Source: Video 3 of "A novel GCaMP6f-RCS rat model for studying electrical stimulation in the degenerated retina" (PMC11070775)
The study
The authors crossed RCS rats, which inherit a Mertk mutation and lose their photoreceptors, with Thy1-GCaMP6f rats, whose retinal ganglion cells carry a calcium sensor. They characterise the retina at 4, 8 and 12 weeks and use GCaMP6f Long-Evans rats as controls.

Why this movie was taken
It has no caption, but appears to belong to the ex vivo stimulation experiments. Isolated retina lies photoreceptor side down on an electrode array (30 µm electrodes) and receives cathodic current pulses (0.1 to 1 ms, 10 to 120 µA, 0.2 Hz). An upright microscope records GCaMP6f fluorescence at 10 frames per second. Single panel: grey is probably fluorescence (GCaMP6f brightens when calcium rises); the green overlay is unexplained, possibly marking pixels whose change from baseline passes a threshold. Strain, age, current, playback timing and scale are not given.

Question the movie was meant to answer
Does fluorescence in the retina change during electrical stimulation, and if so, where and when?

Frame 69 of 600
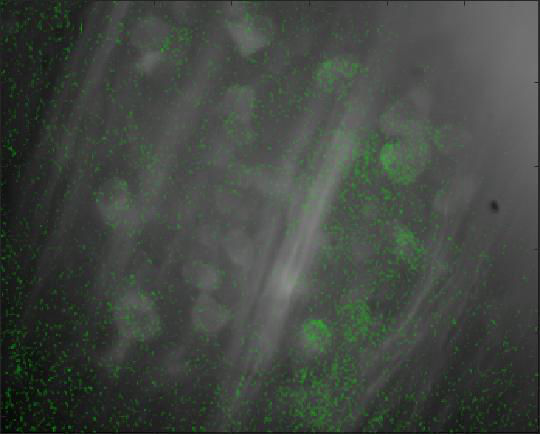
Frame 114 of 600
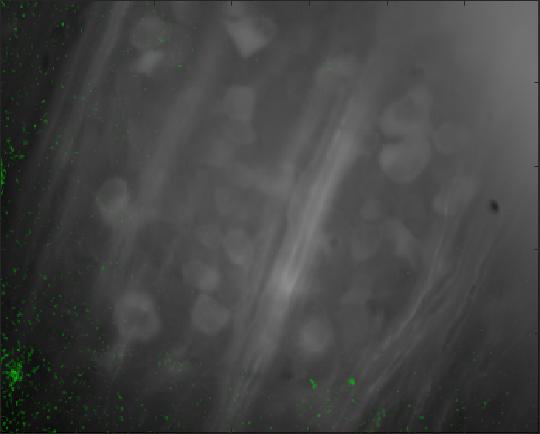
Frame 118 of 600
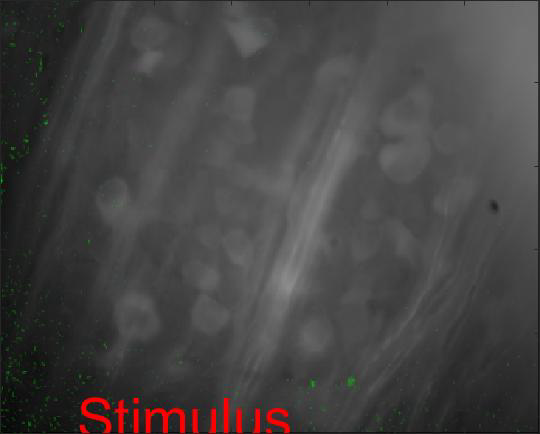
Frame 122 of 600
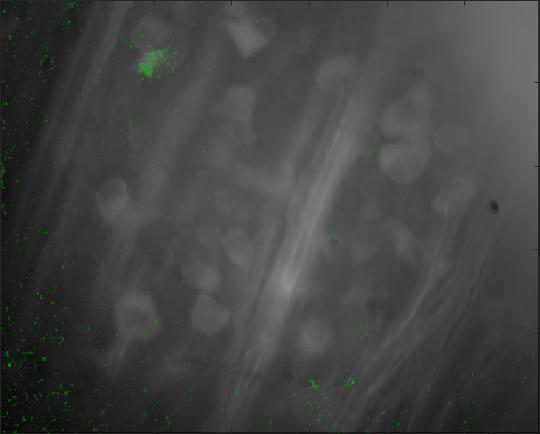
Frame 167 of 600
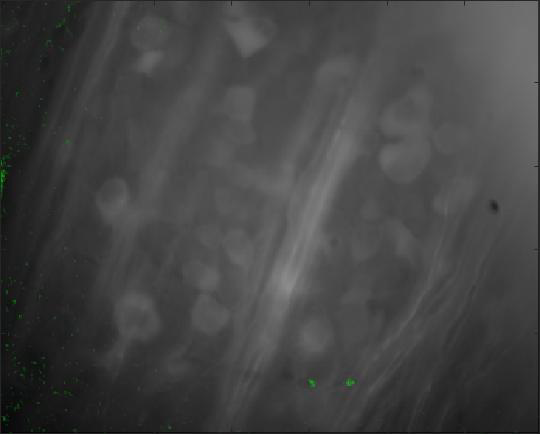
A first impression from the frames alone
Two neighbouring ganglion cells respond in opposite ways: one holds its response to the weak repeat pulses, the other responds to the strong first pulses. Seen: the round soma lights as a clear ring one frame after pulses 2, 5 and 6 (frames 69, 219, 269), even when the rest of the territory is weak. It stays near baseline inside the strong fourth response (frames 172, 175) and is not distinctly lit at frames 324-329. The compact soma beside it is strong at 172 and 324 but not evident at 69, 219 or 269. Falling current or one shared gain change would not easily give opposite orders. Inference: the round cell may fire briefly through direct excitation that resists adaptation, or be inhibited when the network is strongly driven, while its neighbour depends on prolonged network drive. Caveat: the weak-pulse frames are at onset and the strong-pulse frames are 4-6 frames after the label or later, so a brief early flash of the round cell could be missed. At frame 319 saturation hides it.

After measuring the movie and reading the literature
Neighbouring retinal cells are not true opposites
Two neighbouring retinal cells looked as if they preferred opposite electric pulses, but the one said to ignore a strong pulse lights up brightly and briefly just before the frame that was examined.

First the tests that could not be done: no raw fluorescence is available, because the grey layer is static and the green overlay is clipped, and there are no synaptic blockers or recordings. Mechanism is therefore untested. Ring subtraction, the test the reader proposed, was run on the overlay and partly went against a simple account.

Part of the observation is right. The round ganglion-cell soma lights one frame after pulses 2, 5 and 6 (3 of 3), while its compact neighbour is dark; the neighbour is bright at frames 172 and 324. The key claim is wrong: the round cell does respond to the strong fourth pulse, at 0.64, 0.82, 0.41 and 0.13 over frames 169-172. The reader saw only the last of these. At equal delay, one frame after the label, the round cell is brighter than its neighbour after 11 of 12 pulses, so their order does not flip with pulse strength.

In raw overlay both cells follow the same sequence, with the first pulse of each assumed triplet largest or tied in 4 of 4 triplets each. After subtracting a surrounding ring, the round cell is nearly flat: 0.09/0.14/0.09, then 0.28/0.27/0.17; the last two triplets are clipped on the first pulse. Only two triplets can be judged; one is slightly reversed and one tied. The neighbour has a clear response of its own at only 2 of 12 pulses, 4 and 7, and none at the strong pulse 10. Thus the pair may differ in sensitivity or adaptation, but not as opposites.

Across 11 somata in this movie, first pulses are largest in 38 of 41 raw soma-triplets and 10 of 13 unclipped net ones; several others drop out on repeats as the compact cell does. In Video1 the net count is only 3 of 6, so I do not extend the rule there; Video2 is too clipped to test. Neither movie shows an opposite pair.

The compact cell outlasts the round one after pulses 4 and 7 only, partly because clipping lengthens its decay. Direct against network excitation would fit but cannot be separated at 100 ms per frame.

Figure 7A plots similar falling triplets and Figure 8 pooled time courses; text and DataSheet1 do not compare neighbouring cells. The nearest paper opened, PMC11097263, shows that ganglion-cell groups differ under subretinal stimulation; a probably closer one could not be opened. I judge the apparent opposition an artefact of unequal sampling delay: 95% for the missed response to pulse 4, 80% for the whole claim.

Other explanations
1. A real difference in adaptation (R nearly flat, C all-or-none), wrongly described as opposite: about 20%. For: net R 0.28/0.27/0.17 against net C 0.51/0/0. Against: thresholding removes small C responses, so C's loss may be exaggerated.
2. R inhibited by strong drive: as a cause of failure to respond, about 3%, since R reaches 0.82 and 1.00. Inhibition shortening its response cannot be tested; R is also brief after weak pulses.
3. R direct, C network-driven: cannot tell. For: R early and persistent, C later and lost on repeats. Against: 100 ms frames cannot separate spikes within 5 ms from those within 50 ms (PMC9407683); R is also active between pulses (frames 334-346, 486-502); C fails at the strong pulse 10.
4. Display clipping: certainly contributes. The grey layer is static; R is clipped at pulses 7 and 10, C at 4 and 7, which lengthens C's apparent decay.
5. Out-of-focus light: explains C at pulses 10 and 11 (net at most 0.01) and much of R at strong pulses.
6. Noise or drift: under 3% for R, whose ring follows all 12 labels; the two small growing dots below it are probably debris or drift and lie outside the disc.
7. C a displaced amacrine cell: possible; the paper gives 11.5% ChAT-positive cells; no staining in this field.

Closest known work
Nearest opened: PMC11097263 (passages): subretinal stimulation of mouse retina reveals three functional groups of ganglion cells with different excitation and inhibition. Same: neighbouring classes can differ under one stimulus. Differs: voltage clamp, no calcium imaging, no repeat order. 
PMC10604554 (opened, passages): subretinal stimulation with ganglion-cell calcium imaging in rd1 mouse, brief transients and decay times. Same method; different species and frequency question. 
PMC9407683 (opened, passages): desensitisation at 20 Hz, not obvious at 2 Hz; direct versus network spikes. Here pulses are at 0.2 Hz, if the Methods apply. 
PMC11070775 (opened): source paper. 
PMC4931047 (cited in PMC11097263; title says network responses to repeats depend on cell type) and PMC4082997 could not be opened. 
Left as new: nothing established; at most one unexplained pair difference in repeat decline at low rate.

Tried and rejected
Results that went against my reading: ring subtraction removed R's clear preference for first pulses (1 of 2 testable triplets reversed, 1 tied); in Video1 only 3 of 6 unclipped net soma-triplets had the first pulse largest (raw 13 of 17), one soma reversing in all three of its triplets. My earlier statement that fast and slow cells recur in 2 of 2 movies did not survive the half-decay test and is withdrawn. R outlasts C at +4 after 3 of 12 pulses, so 'R brief, C sustained' is limited to pulses 4 and 7. 
Other attempts: recovery of dF/F from the grey layer failed, because it is static. Pixel search for reversed order: 0 px for pulses 7-9 (limited by clipping), 1073 px for 4-6 and 14042 px for 10-12, centred away from the pair. One near-duplicate frame, 463, is away from the claim.

